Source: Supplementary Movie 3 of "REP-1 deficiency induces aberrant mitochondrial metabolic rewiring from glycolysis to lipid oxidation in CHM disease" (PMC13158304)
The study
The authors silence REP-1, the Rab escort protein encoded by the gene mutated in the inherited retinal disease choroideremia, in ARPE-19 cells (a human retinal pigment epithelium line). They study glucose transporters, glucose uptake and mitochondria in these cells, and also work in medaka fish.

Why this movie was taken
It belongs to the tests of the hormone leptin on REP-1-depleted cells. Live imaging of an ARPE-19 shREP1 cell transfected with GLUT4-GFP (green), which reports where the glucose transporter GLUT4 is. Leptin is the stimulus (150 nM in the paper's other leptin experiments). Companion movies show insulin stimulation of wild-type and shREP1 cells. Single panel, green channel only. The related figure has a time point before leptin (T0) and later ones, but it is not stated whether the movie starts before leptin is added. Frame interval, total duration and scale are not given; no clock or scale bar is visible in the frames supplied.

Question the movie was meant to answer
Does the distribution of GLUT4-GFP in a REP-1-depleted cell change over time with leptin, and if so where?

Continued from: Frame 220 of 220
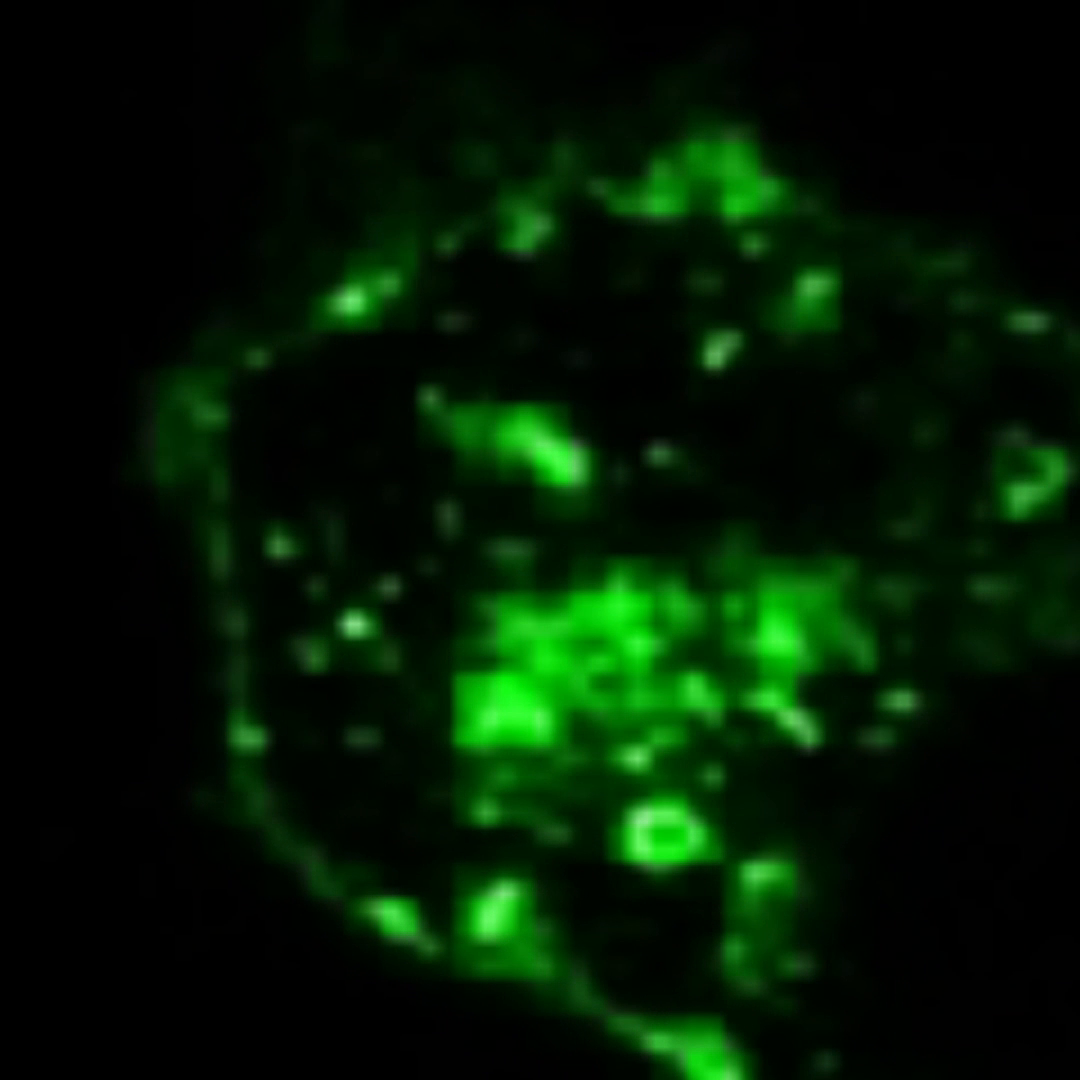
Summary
GLUT4 brings glucose into a cell only from the plasma membrane. Rab-driven traffic moves it between that surface and internal stores, and losing REP-1 may impair this by leaving some Rabs without their membrane anchor. In this REP-1-depleted cell, most GLUT4-GFP starts in a central cluster and neighbouring bodies, with a thin, patchy surface pool (frame 1). Times are frame numbers because the interval is unknown; the 220 frames hold only 38 distinct images.

The internal compartments keep remodelling. Two bodies below the cluster are briefly bridged (frame 22) and part (29). One then fades to a faint haze by 106; the other draws its own two lobes together (58–81) and becomes a ring by 93 that lasts to the end. A compact endosome extends and loses tubules (106–155), and the main cluster loosens into a mesh (155–220). Compartments gather beneath the lower edge from frame 52, and one punctum settles at the upper flank by 118. These last to the end, lengthening and shortening along the membrane. The outline thins early, mostly by frame 29, does not brighten overall afterwards, and becomes more broken along the upper flanks.

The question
The movie answers this partly. GLUT4-GFP distribution does change. The central store loosens: its brightest area falls by more than half from frame 16 to 220, while the signal in that region falls by only about an eighth. Discrete compartments lie under the lower edge and upper flank in frames 118, 166 and 220 that were absent there in frame 1. This is a local shift toward the periphery, but fusion was never clearly seen and flattening along the membrane reversed (135–147). No sustained, cell-wide gain appears: the edge holds about 17% of the signal at frame 1, 13% at 52 and 15% at 220. In the companion movie of a wild-type cell given insulin, the edge brightens by about half, so a gain that large would have shown here; the shREP1 cell given insulin shows no such rise. The stimuli differ and each is one cell. The movie cannot credit any change to leptin, because the time of addition is unknown and this one cell in one optical section has no untreated control. A small or slow response remains possible.

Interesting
GLUT4 structures stay at the membrane for many frames without lasting spread. They could be docked vesicles whose fusion is slow, perhaps because a Rab such as Rab10 or Rab8A is poorly prenylated; REP-1-null human RPE cells keep only about 41% of normal Rab8a on membranes (PMC11201631). They could also have fused already, since in unstimulated adipocytes most fusion leaves GLUT4 in clusters that insulin disperses (PMC10600063). Their persistence is fairly certain; the cause is a guess. TIRF imaging of pHluorin-tagged GLUT4, with REP-1 rescue, would separate these.

One body becomes a ring and repeatedly gains and loses thin links to its neighbours (93–220) without clearly growing. I am moderately sure it is a hollow endosome, but not that REP-1 loss or overexpression causes it. Rab5, Rab7 and LAMP1 markers, in wild-type and shREP1 cells at matched expression, would help.

The cell edge changes shape: the prominent lower corner is smoothed away by 52, the side outline moves inward by about 5% of the field width by 220, and faint haze grows beyond the upper flank. Retraction with ruffling or a spreading thin margin would fit. Detail inside the cell does not blur steadily, which argues against simple loss of focus, but a tilt is possible, so confidence is low. A membrane dye, actin reporter and z-stacks, with and without leptin, would separate them.

